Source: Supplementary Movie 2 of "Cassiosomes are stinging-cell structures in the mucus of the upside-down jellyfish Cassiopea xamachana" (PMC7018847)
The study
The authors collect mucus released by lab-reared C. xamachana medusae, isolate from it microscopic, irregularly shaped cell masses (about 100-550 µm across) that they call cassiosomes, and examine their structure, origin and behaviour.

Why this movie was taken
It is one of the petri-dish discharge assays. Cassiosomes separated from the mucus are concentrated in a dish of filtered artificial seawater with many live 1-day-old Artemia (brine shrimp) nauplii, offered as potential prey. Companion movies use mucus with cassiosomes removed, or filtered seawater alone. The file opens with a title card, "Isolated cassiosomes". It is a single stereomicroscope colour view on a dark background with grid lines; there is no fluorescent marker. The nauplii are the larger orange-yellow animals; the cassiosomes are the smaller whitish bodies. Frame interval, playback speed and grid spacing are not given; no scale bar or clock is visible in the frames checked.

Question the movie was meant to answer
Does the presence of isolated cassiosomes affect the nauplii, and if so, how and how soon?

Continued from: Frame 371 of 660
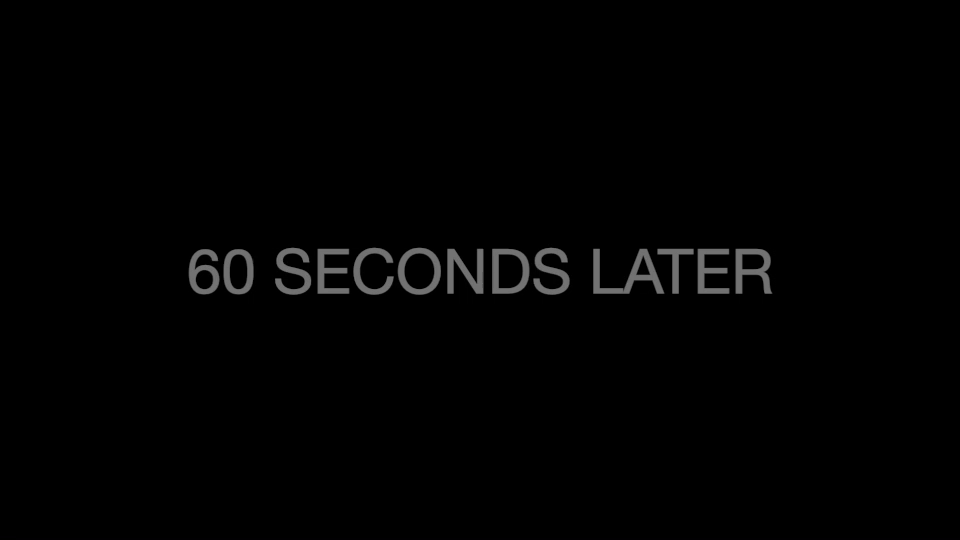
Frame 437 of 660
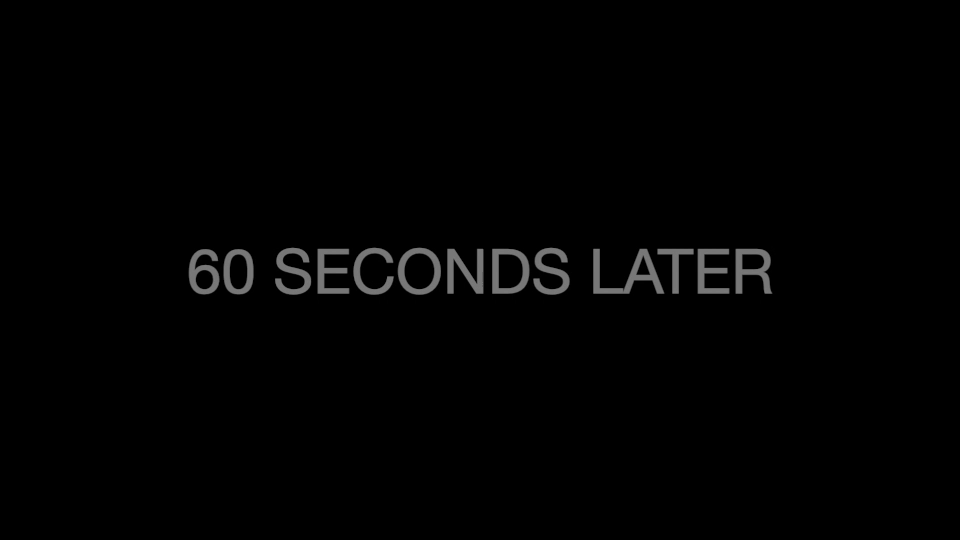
The nauplii and cassiosomes stay out of sight behind the "60 seconds later" card, so this interval adds nothing about swimming, contact or stinging. The card's time on screen is editing rather than biology and cannot be used to measure how fast the prey respond.

When the dish returns, the nauplii's limbs will be worth as much attention as their positions. A nauplius held by nematocyst tubules but not yet paralysed should keep beating its second antennae without getting anywhere, whereas one affected by venom should probably twitch weakly or stop beating while free to drift. A single still view cannot separate these, so several successive frames will be needed. The cassiosomes may also have changed: if they keep gliding after prey contact, their cilia are still working, though that would not reveal how many nematocysts remain undischarged.

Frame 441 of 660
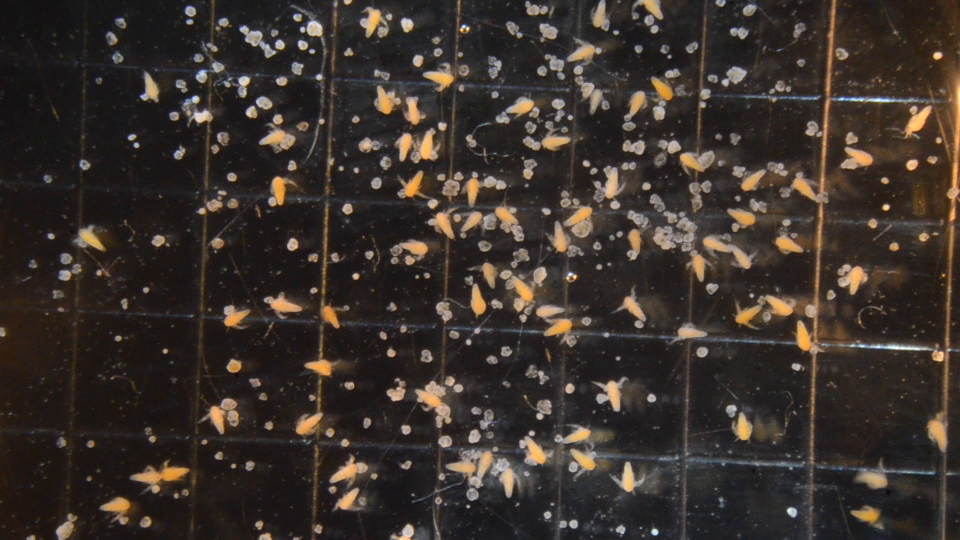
The nauplii and cassiosomes are now closely paired across the dish, as expected if contacts have accumulated over the stated minute. Many nauplii have one or more cassiosomes against the broad, limb-bearing end, and one in the lower centre is wedged between two clusters. The rowing antennae sweep widest and lead the animal, so they should strike cassiosomes first, and discharged nematocyst tubules could then hold the two together. Chance overlap is still likely for some pairs in such crowding.

Most animals are sharply outlined in the same focus as the cassiosomes, with few of the streaks seen during delivery. Nauplii have therefore probably come down among the cassiosomes, which makes real contact more plausible than when they entered above. Several hold their antennae spread, yet others have no obvious partner, so earlier stings or a dissolved toxin remain possible if those too prove still. This single live view cannot distinguish paralysis, tethered rowing or a pause between strokes; the next frames must show whether limbs or bodies move.

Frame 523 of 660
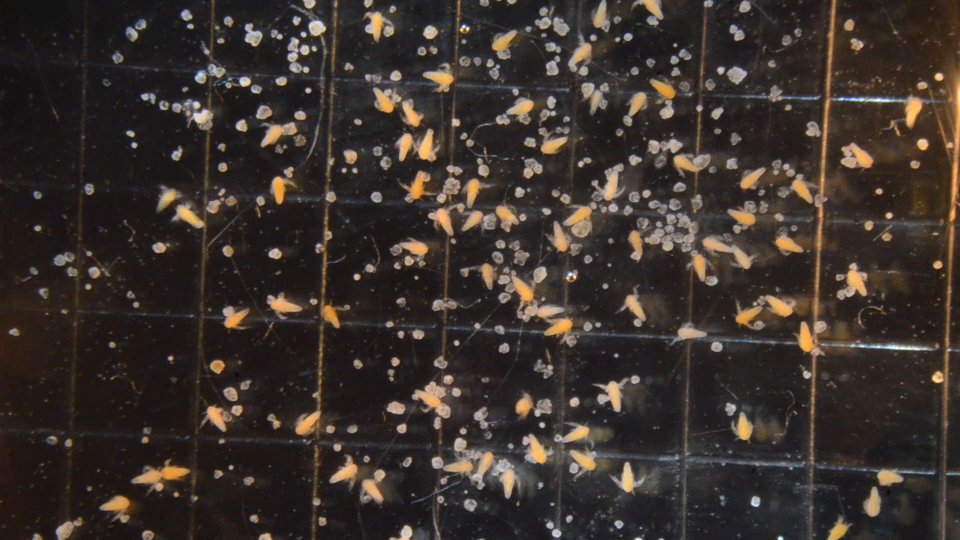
Most nauplii have now lost both swimming and limb beat, while a minority still row freely. Roughly sixty keep almost the same position and heading throughout, many with cassiosomes against them, and their outstretched or curled antennae hold one posture from frame to frame. Tethered but healthy animals should go on beating in place, so paralysis is the better reading for most, probably by venom; whether they are dead cannot be told. In contrast, several animals in the sparse margins, and a few crossing the crowded centre, travel many body lengths and turn repeatedly. This split in shared water strengthens the case for contact stinging over a fast, uniformly acting dissolved toxin, although unequal exposure or sensitivity could contribute.

Nearness alone does not stop a nauplius: one swimmer passes beside a small cassiosome group in the crowded centre and moves on, perhaps above it or without triggering discharge. Some stalled animals have no obvious partner, consistent with an earlier sting. Cassiosomes still glide in scattered directions, at about two thirds of their pace before prey arrived if playback speed is unchanged, some loosening from stalled prey, so their motility persists and pairing need not be permanent.

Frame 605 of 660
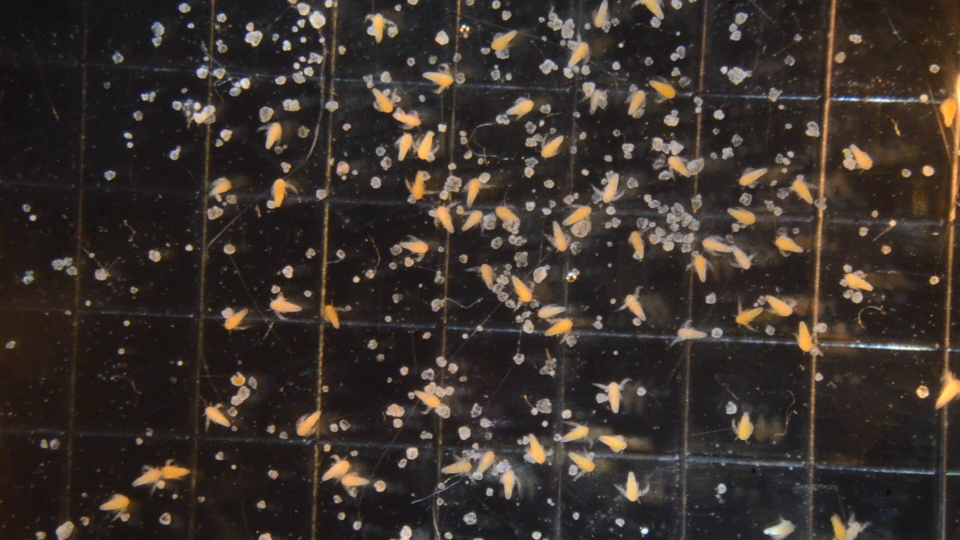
The impairment is persisting: most nauplii among the cassiosomes, again about sixty, stay at the same spots and headings with motionless limbs. That lasts too long for a pause between strokes and fits paralysis better than tethering alone. A revealing exception lies near the lower edge: one nauplius, with a cassiosome at its limb-bearing end, repeatedly rocks around that point with its limbs blurred, while the animal beside it keeps a curled, nearly unmoving antenna. So a nauplius can be held while its muscles still work, and tethering and paralysis can be separate steps.

The remaining swimmers show no obvious slowing. One threads the crowded lower centre past cassiosomes and stalled nauplii without stopping. In the sparse side area, two swimmers start close together and soon separate; one of them repeatedly comes up against or over a small cassiosome group, moves off, and is back beside it at the end. If these are real contacts, not every touch stops prey: discharge may have failed, nearby capsules may be spent, or the dose may be too small. No new swim-touch-stop sequence appears.

Cassiosomes keep gliding and regrouping while stalled nauplii stay put, so their probably ciliary motility outlasts prey contact.

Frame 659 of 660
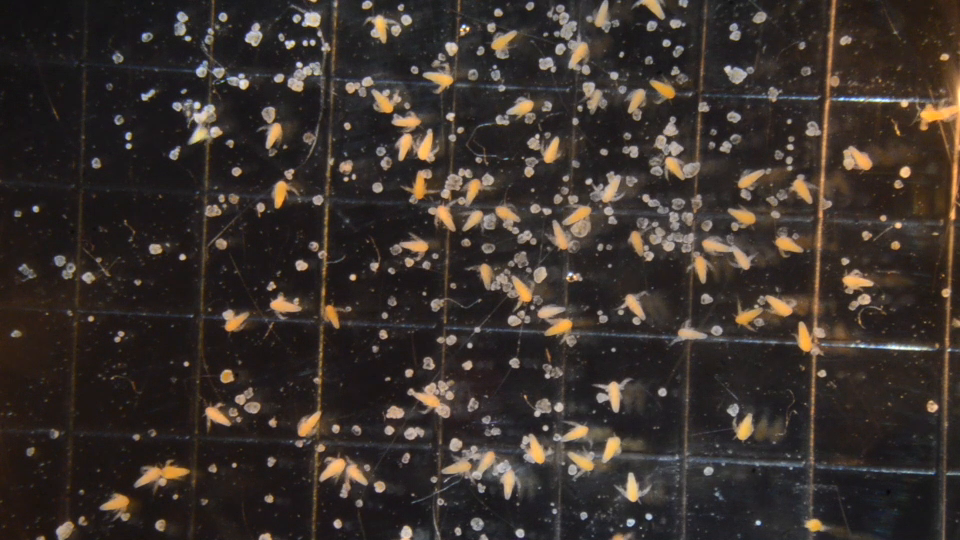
The nauplii's impairment lasts to the end of the film: about sixty among the cassiosomes keep their places with still limbs, while a few still swim. The held nauplius near the lower edge goes on rocking about the cassiosome at its limb end, so that animal is tethered but not paralysed. A nearby free animal in the lower centre, with no cassiosome visibly attached, turns repeatedly within about a body length; it may be weakened or simply swimming slowly. Near the bright edge, a touching pair of cassiosomes glides away from a stalled nauplius that does not recover, though others remain against it. That favours lasting venom effects over tethering by that pair alone.

The active swimmer of the sparse side area leaves its cassiosome group, lies briefly against one cassiosome, swims off, comes up against a touching pair, and leaves that too, ending at the edge of a clump. Its limbs are blurred by beating throughout, so it was never stalled, and repeated apparent contact has not disabled it.

Overall, cassiosomes appear to disable many nauplii by roughly a minute, probably through contact stinging: a few animals were seen to touch, struggle and stop before the cut. The film shows neither nematocyst discharge nor proof of death, and the controls must exclude handling or dissolved toxin.

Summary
Cassiosomes are shed cell masses, known from published work to carry stinging and ciliated cells. Before prey arrived they glided in scattered directions, probably by ciliary beating, at about 0.02 body widths per frame, and some formed or rearranged clumps. Artemia nauplii filled the pipette by frame 205 and were in the dish by frame 225. Delivery flow first spread them and carried some cassiosomes; by about frame 321 it had faded, and most nauplii were rowing.

Individual nauplii were caught from the start. One touched a cassiosome by frame 219, rocked with beating limbs, and by about frame 261 held a curled, motionless antenna; it and its cassiosome moved as a unit until the cut. Another stopped among cassiosomes at about frame 261, and one at a lone cassiosome at frames 319-331. About a dozen were held by frame 367. A card (by frame 371) then skips 60 seconds. From frame 441 to 659 roughly sixty nauplii held their positions with still limbs, while a minority swam. Cassiosomes kept gliding, somewhat more slowly. Contact stinging that tethers and then paralyses is the likeliest explanation, but nematocyst discharge was not visible. Frame interval is unknown, so only the stated minute gives a time scale.

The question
Largely answered. In the presence of isolated cassiosomes, most nauplii lose swimming and limb beat, while a minority continue. The first are held almost as soon as they touch a cassiosome, and in the animals followed the limbs or body fall still some 20 to 40 frames later; by roughly a minute after the cut failure is widespread and lasting. Animal-by-animal touch, struggle and stop, with swimmers alongside, favours contact stinging over a fast, uniform dissolved toxin. In the companion films, nauplii in seawater alone still swim after the same stated minute, which argues against handling injury, and those held in mucus without cassiosomes mostly keep beating their limbs in place, so motionless limbs go with the cassiosomes. Discharge is not seen, death is not shown, and a slower toxin released by cassiosomes is not excluded.

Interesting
1. Cassiosomes keep gliding and regrouping after prey contact, and a pair leaves a stalled nauplius (frames 605-659). They might sting more than one animal. Continued motility is fairly certain; reuse is a guess. Track single cassiosomes through successive fresh nauplii, counting undischarged capsules after each.

2. Some nauplii keep swimming after apparent contact: others leave the lone cassiosome that holds one animal (frames 319-341), and one swimmer meets several cassiosomes without stopping (frames 561-659). Stinging may need a threshold number of discharges, or some cassiosomes may be spent. Survival of swimming is clear; true contact is uncertain because depth is unresolved. Film single pairs from the side at high speed, varying cassiosome number and discharge history.

3. Holding and paralysis look like separate steps. The first caught animals struggle before their limbs stop, and one held nauplius still rocks about its cassiosome at the end (frames 523-659) while most others are still. Tubules may tether at once and venom act later, with dose deciding the outcome. The order is clear in a few animals; the mechanism is not. Image limb beats and tubules at high magnification, then transfer nauplii to clean seawater to test recovery.

